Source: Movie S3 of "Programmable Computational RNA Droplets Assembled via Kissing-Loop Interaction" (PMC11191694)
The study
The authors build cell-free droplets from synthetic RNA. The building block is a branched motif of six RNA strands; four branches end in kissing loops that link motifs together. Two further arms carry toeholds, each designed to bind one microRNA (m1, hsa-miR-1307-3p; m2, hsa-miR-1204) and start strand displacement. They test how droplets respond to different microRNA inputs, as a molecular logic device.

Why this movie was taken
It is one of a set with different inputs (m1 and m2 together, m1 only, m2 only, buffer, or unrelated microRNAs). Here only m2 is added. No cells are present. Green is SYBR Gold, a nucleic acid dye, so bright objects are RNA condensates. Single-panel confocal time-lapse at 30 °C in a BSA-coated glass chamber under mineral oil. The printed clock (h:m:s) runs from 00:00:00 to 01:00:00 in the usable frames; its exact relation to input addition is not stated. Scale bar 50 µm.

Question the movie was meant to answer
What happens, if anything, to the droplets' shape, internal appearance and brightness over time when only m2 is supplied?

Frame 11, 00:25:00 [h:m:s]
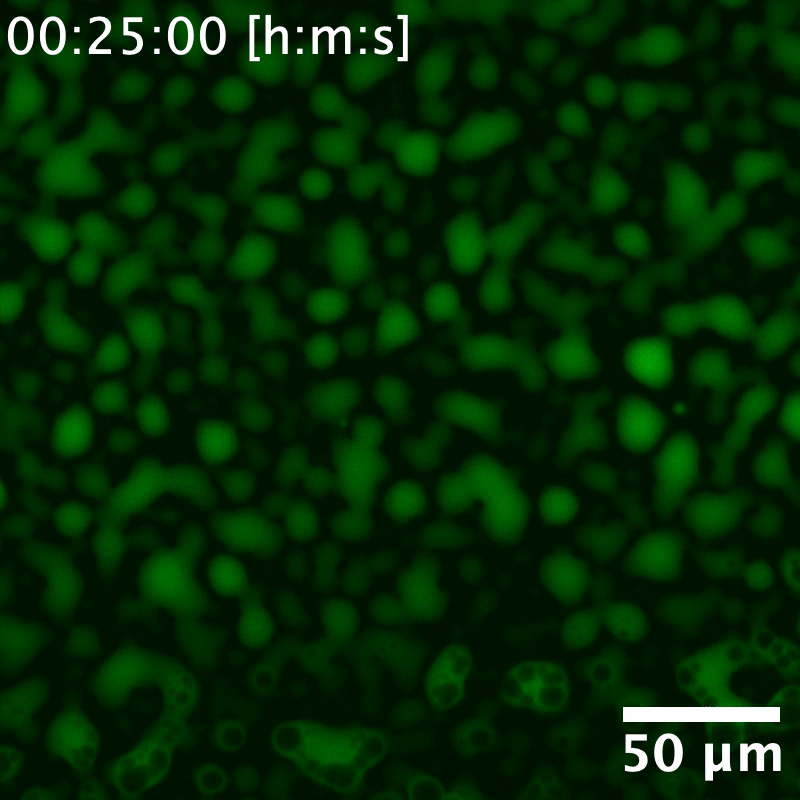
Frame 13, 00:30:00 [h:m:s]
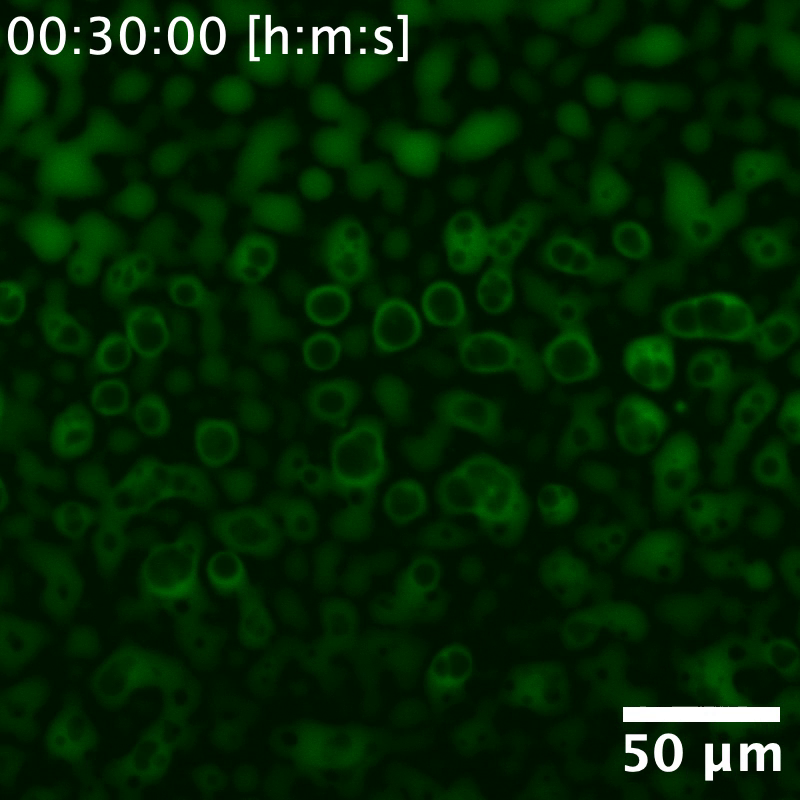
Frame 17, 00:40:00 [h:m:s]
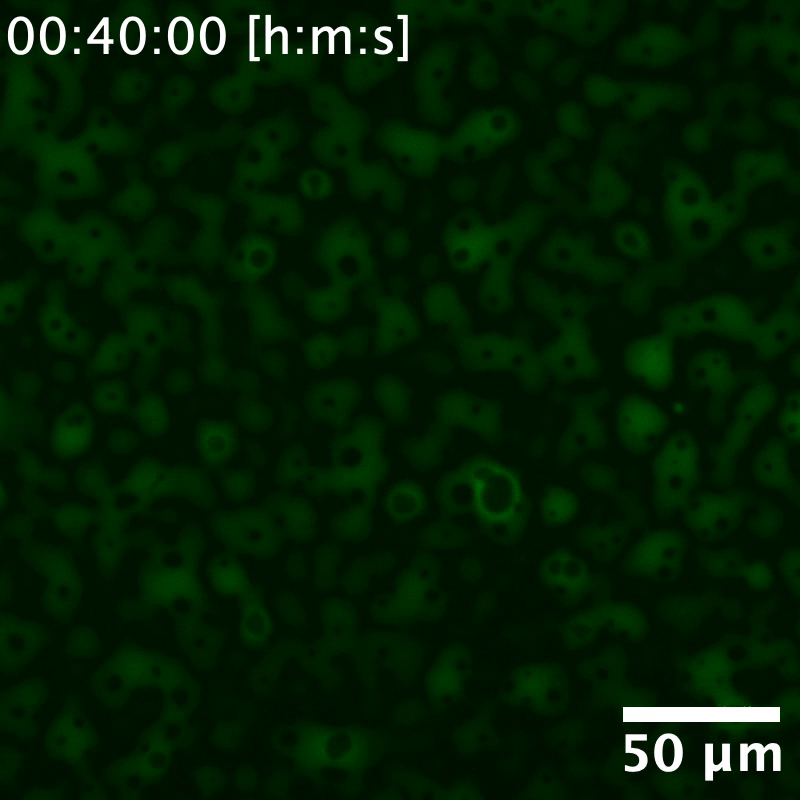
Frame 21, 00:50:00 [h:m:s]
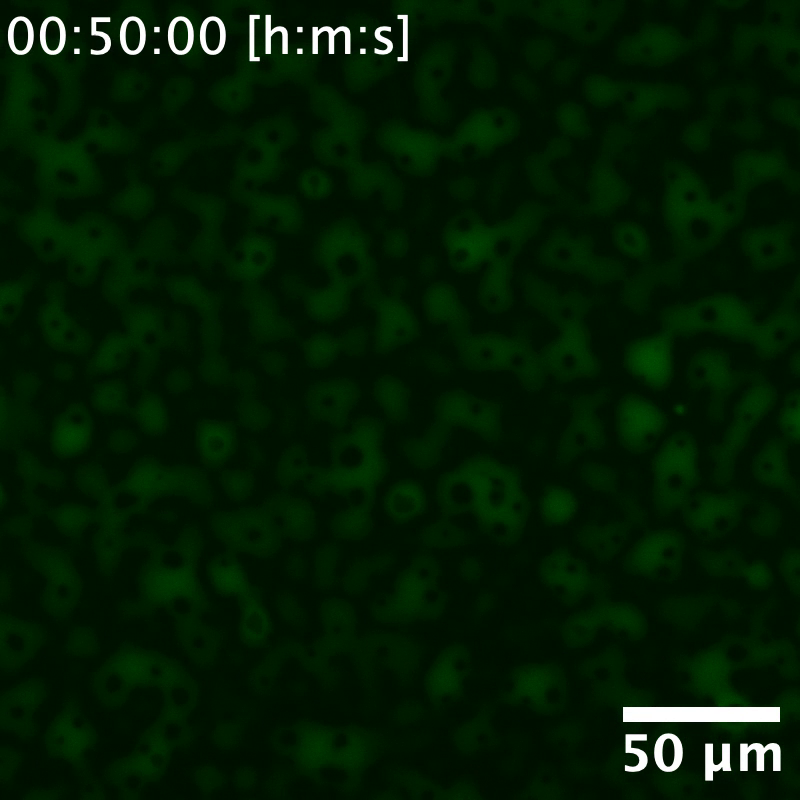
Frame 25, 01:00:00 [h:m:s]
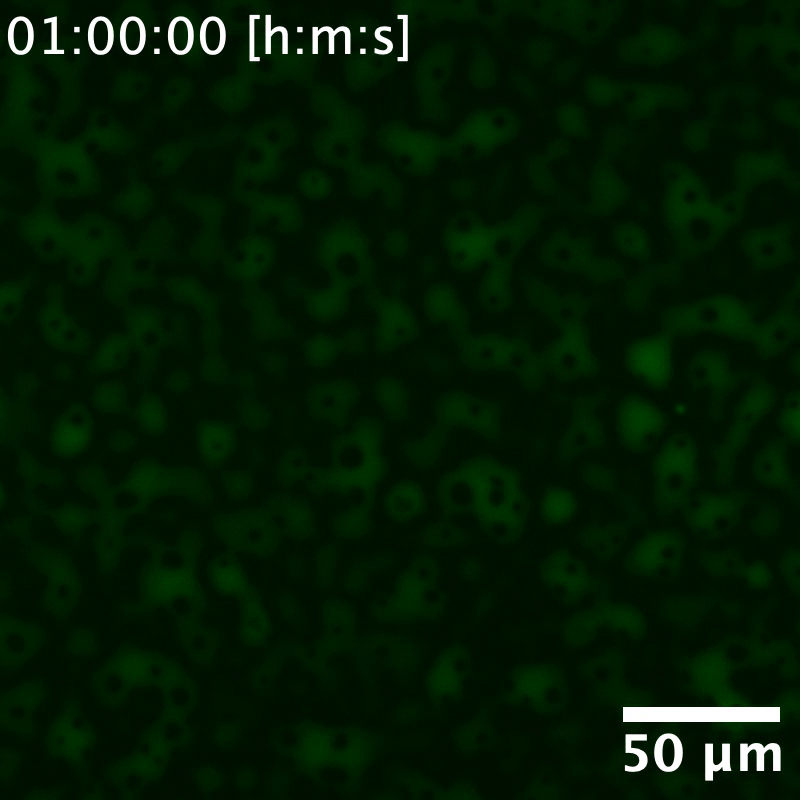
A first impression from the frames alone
A body hollows a second time, long after the front has passed. Seen: this body is multi-vacuolated at 30 min and mottled and partly filled at 35 min. At 40 min it holds one prominent vacuole with a bright rim. By 45 min the rim brightness is gone though the lumen is open, and by 50 min the space is a cluster of small pockets. Isolated bright-rimmed vacuoles also persist at 35 min near the left and right edges while their neighbours have refilled, and they are filled or less distinct by 40 min. Inference: vacuoles may go through repeated inflate, vent and reseal cycles in large bodies, as trapped strands accumulate slowly; septum rupture merging several pockets is an alternative. The bright rim may mark active inflation.

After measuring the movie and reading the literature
A few RNA droplets hollow out twice
After a wave of pore formation swept through synthetic RNA droplets given one microRNA, the pores in 3 of about 85 pore-bearing droplets partly closed, swelled again some five to ten minutes later, and then shrank.

What could not be tested comes first: there is one focal plane, one image per 5 min and no tracer, so vacuole volume and venting are unknown. Second hollowing was clear in 3 of about 85 pore-bearing bodies, so it is rare.

Adding only m2 leaves the RNA droplets intact but sends a wave of pore formation through them, at the bottom of the field by 25 min and the centre by 30 min. Most droplets then close up, leaving small dark holes. The authors report transient pores and cite osmotic pressure on a looser network; their one-day image still shows many small holes.

In the index body the central lumen grows from 20 to 103 um2 between 35 and 40 min, then shrinks to 43 um2 by 50 min, leaving two lasting pockets. A stricter contour gives 17, 56, 38 and 24 um2. Its rim peaks at 40 min although total signal nearby keeps falling. Another lumen in the same body stays at 35-37 um2, and lateral shift is below 0.2 px, so stage focus does not explain it. Whether it had closed beforehand is mixed: one measure of total hollow area falls from 131 to 84 um2 before rising to 137, but another shows no dip and core intensity did not recover. Two other bodies, (252,257) and (465,242), show the close, swell and shrink sequence by eye more clearly.

No second swelling was counted among 177, 167 and 166 bodies in the m1-only, buffer and m3+m4 movies. With both inputs, one body shows a suggestive late ring.

Osmotic re-swelling, probably helped by merging with the pocket above, fits best. Apparent radial growth of 6-11 nm/s lies within the 2-32 nm/s known for DNA nanostar droplets that cycle under restriction enzymes. Against it, the body outline shrank slightly, from 444 to 410 um2, as the lumen grew. Merger alone needs hidden pockets; vertical drift of the lumen is disfavoured because its core stays dark while it narrows. Neither is excluded.

The first reader's mechanism outruns the data: no more than one re-expansion is seen, venting is unresolved, and the m2-only design draws the opened strand still attached, so trapped free strands are not expected. Brightness accompanies swelling but may be partly optical.

Repeated vacuole cycles are known in enzyme-cut DNA droplets and electrically driven coacervates. What remains new is modest: a rare second swelling after a microRNA input without enzyme, not described in the source text, Figure 5 or Figure S9.

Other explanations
(1) Pocket coalescence by septum rupture, without inflation (about 20%). For: at 40 min the big lumen joins the upper pocket and a bright remnant sits at the junction; no outline swelling. Against: named in-plane pockets at 35 min (20+5+14 um2) sum to 39, not 103, and total hollow area rises by both measures. Out-of-plane pockets are invisible, so it probably contributes.

(2) A constant lumen drifting vertically through the focal plane (about 15%). For: single plane; grey floor (median 45, then 30 at 35 and 40 min, outside about 17) means the lumen does not span the section. Against: the left lumen is constant, so not stage focus; the core stays at 23-27 while the lumen narrows, whereas a departing lumen should turn grey.

(3) Scaling, bleaching or codec artefact (under 5%): smooth fading, near-identical duplicate frames, neighbours not in step.

(4) Delayed FIRST inflation: rejected for the three counted bodies, which had lumens at 30 min; likely for (75,424), (498,121) and (690,195); (340,741) has only a faint 4 um2 trace at 30 min.

(5) Slow coarsening of residual holes: fits (346,457), which grows without collapse, not the three counted.

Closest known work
Nearest: PMC10275875 (passages opened). DNA nanostar droplets cut by restriction enzymes show repeated vacuole growth and popping in certain larger droplets, period tens of minutes, attributed to osmotic fragments. Same: nucleic acid nanostar liquid, a subset of droplets, similar growth rate. Differs: DNA, enzyme, multiple cycles, measured model. Left as new: one re-expansion in RNA droplets after a microRNA input, with no enzyme added.
PMC4756681 (passages opened): polylysine/DNA coacervates in an electric field, repeated vacuole nucleation, growth, expulsion; different driver.
PMC12887606 (passages opened): ribozyme-cut RNA nanostar droplets, occasional transient vacuoles; no repeats in passages read.
PMC13680278 (passages opened): RNA kissing-loop droplets with mutant nanostars, vacuoles stable for days.
PMC11289419 (opened by keyword): RNA nanostar condensates; no vacuole passage found.

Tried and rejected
Lateral drift and splices excluded. A field-wide hole count was useless: it counted gaps between droplets in controls too, so counts inside segmented bodies replaced it. That method failed for m1+m2 (5 bodies), judged by eye only. Automatic rules missed the index body and flagged false or marginal cases, removed after viewing. Some 'late lumens' were first inflations or gaps. Four searches on vacuole cycling and bubbling, two on RNA/DNA droplets (28, 29), one on bubbling cycles (30), and one title search for an earlier enzyme-degradation study, not found (36).

